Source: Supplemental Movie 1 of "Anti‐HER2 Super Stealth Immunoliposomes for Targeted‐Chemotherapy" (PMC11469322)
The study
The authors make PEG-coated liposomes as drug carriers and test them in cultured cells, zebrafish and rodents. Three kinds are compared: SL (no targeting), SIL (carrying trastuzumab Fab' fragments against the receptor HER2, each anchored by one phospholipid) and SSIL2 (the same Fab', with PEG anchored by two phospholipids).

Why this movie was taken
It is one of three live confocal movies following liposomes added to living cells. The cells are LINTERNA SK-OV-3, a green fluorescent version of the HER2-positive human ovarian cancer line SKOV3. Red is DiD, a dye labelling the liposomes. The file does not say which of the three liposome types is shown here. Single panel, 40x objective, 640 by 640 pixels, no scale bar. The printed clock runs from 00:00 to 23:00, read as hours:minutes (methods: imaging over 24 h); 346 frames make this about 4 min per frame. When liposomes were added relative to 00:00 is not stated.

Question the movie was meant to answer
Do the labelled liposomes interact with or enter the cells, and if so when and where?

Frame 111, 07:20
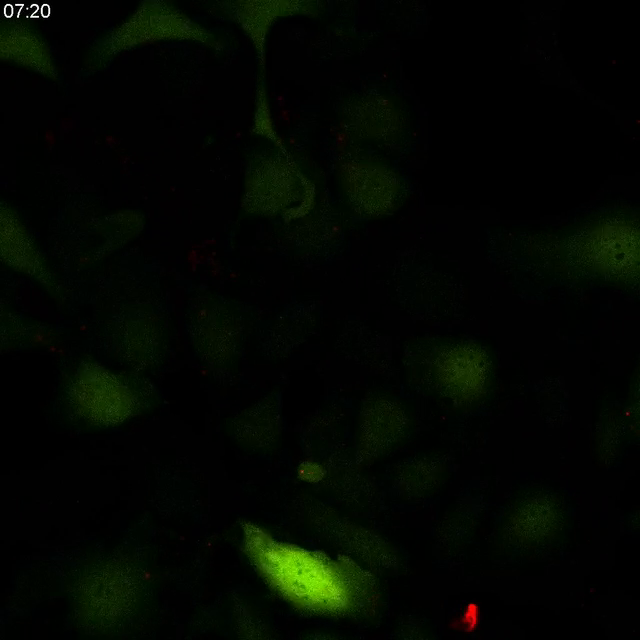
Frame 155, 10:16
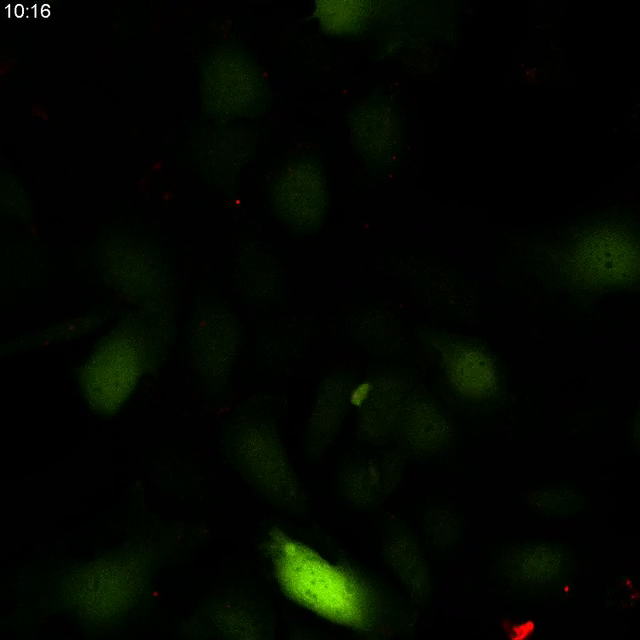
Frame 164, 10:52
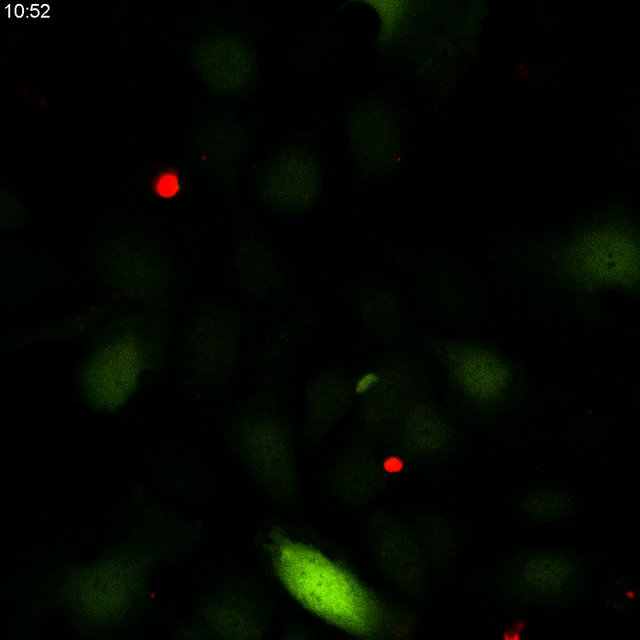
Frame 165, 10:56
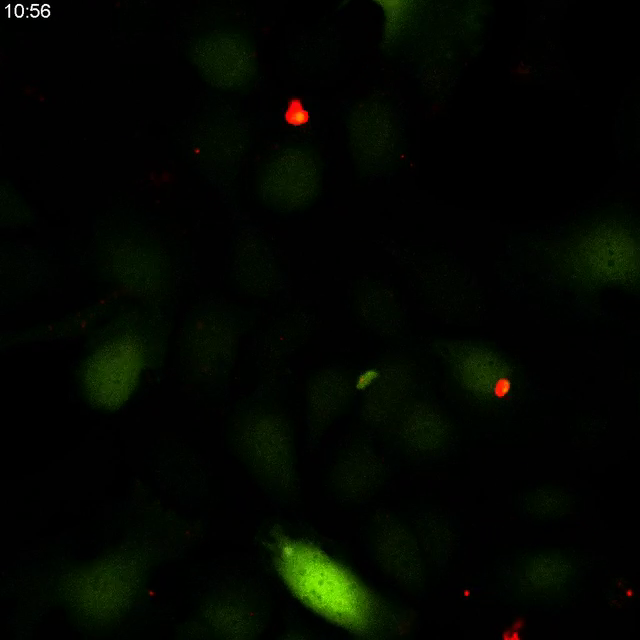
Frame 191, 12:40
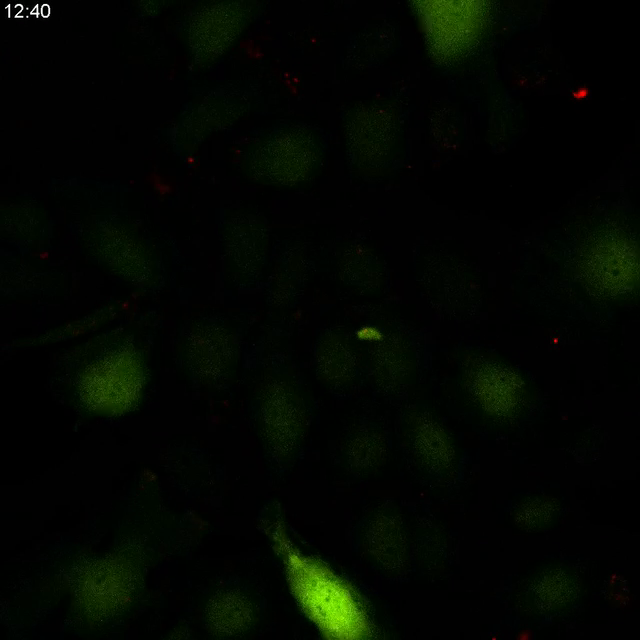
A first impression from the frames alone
The isolated fragment survives for hours, shrinking and brightening without visible loss of fluorescent protein. Between 07:20 and 23:00 the fragment becomes a compact, sharply bounded body. The notes record its outline shrinking and its fluorescent protein brightening by similar factors, so total signal seems roughly conserved. That implies a sealed membrane and little net protein loss (inference). Without a nucleus, prompt lysis or degradation might be expected. Water loss, cortical rounding into a thicker body, or storage inside a neighbour's vacuole could each explain it.

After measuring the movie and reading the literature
Severed cell fragment stays whole for hours
One piece torn from the stretched arm of a cancer cell stays whole and fluorescent for about 18 hours while getting smaller and brighter, but such lasting fragments are already known and five of five intact neighbouring cells also shrink and brighten in the last twelve hours.

What cannot be tested comes first. This movie has no z-stack, membrane, viability or DNA dye, so sealing, life, lack of a nucleus and true volume are inferences. The test for late shrinkage special to the fragment came out against it.

A green SKOV3 cell stretches a thin process over its neighbours. Between about 04:12 and 05:00 the bridge parts; the stump withdraws and the far swelling, carrying one liposome dot, is left alone. I followed this single piece to the last frame, about 18 hours, with no jump over 8 px. It spreads, rounds up, is squeezed between two dim cells at about 08:40-09:40 and ends smooth and compact.

The first reader was right that it persists, shrinks and brightens: from frames 111-120 to 331-340 area falls 2.8-fold and mean green rises 3.7-fold, at every threshold and without clipping. 'Total signal conserved' is only approximate. Integrated green rises 1.2-1.4-fold, had doubled since severing, and dips 28-44% during squeezing. Mean x area^1.5 falls 20% over the same period and is flat only after frame 161. One optical section does not weigh protein.

The missing control was the intact cells. From frames 161-180 to 331-346 five of five neighbours lose 28-39% of their outline area, against 36% for the fragment. Their peaks rise 1.14-2.57-fold, against 1.8-fold; three of five exceed the fragment and two do not. All three movies brighten late. Noise at a given green level barely changes, which makes a simple gain rise unlikely, though that test was not validated. Late shrinkage is therefore shared; whether from concentrating medium, retracting cells or focus is unknown. The earlier brightening, before frame 200, was not shared and fits rounding and squeezing.

Movie 2 has a second detached process tip that holds near-constant area and signal for about 7 hours and then meets a cell. So persistence is seen in two of two fragments, but progressive shrinking and brightening in one of two.

Keeping fluorescent protein for hours supports a closed membrane but not life; a condensed dead piece remains possible. Vacuole storage is unlikely. The expectation of prompt lysis without a nucleus is wrong: blebbisomes form by the same retraction and tube-severing and stay active for days, and flow-torn tumour fragments retain dye. The source paper's text, the five figures opened and its supplement do not show the event. What is left as new is a cell line and one quiet end state. The finding is real, ordinary and already explained.

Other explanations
1) Field-wide late change, biological or optical; about 0.7 that it explains most of the late phase, and it coexists with the best explanation. FOR: 5 of 5 neighbours lose 28-39% of outline area and brighten 1.14-2.57-fold; mean green rises late in all three movies, about 1.3, 2.5 and 1.7-fold; the Movie 2 fragment did not brighten over frames 44-148, before that movie's late rise. AGAINST: fragment brightening before frame 200 came while neighbours were flat. Within this rival, a pure gain rise is unlikely (about 0.1): areas shrink too and noise at a given level is nearly unchanged. Of two immobile bodies in Movie 2, one is flat near 22k to frame 270 and then reaches 35k, the other is erratic (11.6k to 20.0k).
2) Dead, condensed fragment in the late state; about 0.35, not excluded. FOR: smooth, compact, no protrusions after about frame 160. AGAINST: protein retained.
3) Stored in a neighbour's vacuole; about 0.15. FOR: overlies or is wedged between dim cells at frames 131-146. AGAINST: from frame 190 it lies at or beyond the cell edge.
4) Small nucleated cell or landed debris; about 0.05. AGAINST: origin followed frame by frame.

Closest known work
NEAREST: PMC11906356 (opened; Blebbisomes, Nat Cell Biol 2025). SAME: part of a motile cell stays attached as the cell retracts, a membrane tube links them and is severed, and an anucleate piece averaging 10 um remains; normal and cancer cells do it; pieces hold working mitochondria, keep blebbing and interact for days, and can undergo apoptosis. DIFFERS: those bleb and move; this one ends quiet and compact, with no organelle marker; a search for 'SKOV' in that paper gave no passage. WHAT IS LEFT AS NEW: only the cell line and one quiet, compact end state, whose late part is shared with neighbours.
PMC12376581 (opened; shearosomes). SAME: calcein-positive, Hoechst-negative tumour-cell fragments about 5 um across, including ovarian OVSAHO. DIFFERS: torn off by flow within seconds.
PMC12341899 (opened). Enucleated Amoeba proteus crawl and by its citation live up to 2 weeks. DIFFERS: amoeba, surgery.
PMC7500557 (opened). Enucleated mammalian cells measured 3-5 h after reseeding. DIFFERS: induced enucleation.
PMC4552846 and PMC11473597 (abstracts only). Cut anucleate fragments blebbing; migrasomes on retraction fibres.

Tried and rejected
First automatic track began about 43 px off and followed dim cells; replaced by hand waypoints plus local segmentation. DiD as the main source of the yellow colour rejected, with a small red excess left. Saturation rejected. A simple gain rise judged unlikely. My earlier statement that neighbours brighten 'as much or more' was too strong: 3 of 5 do, 2 of 5 do not. My earlier statement that the dip was 'nearly half' holds only for the outline method (44%); fixed circles give 28-36%. Movie 2's lower-right bodies not counted: they change shape like whole cells. Movie 3's dot not counted: origin unseen. One search for SKOV3 process fragments found none.

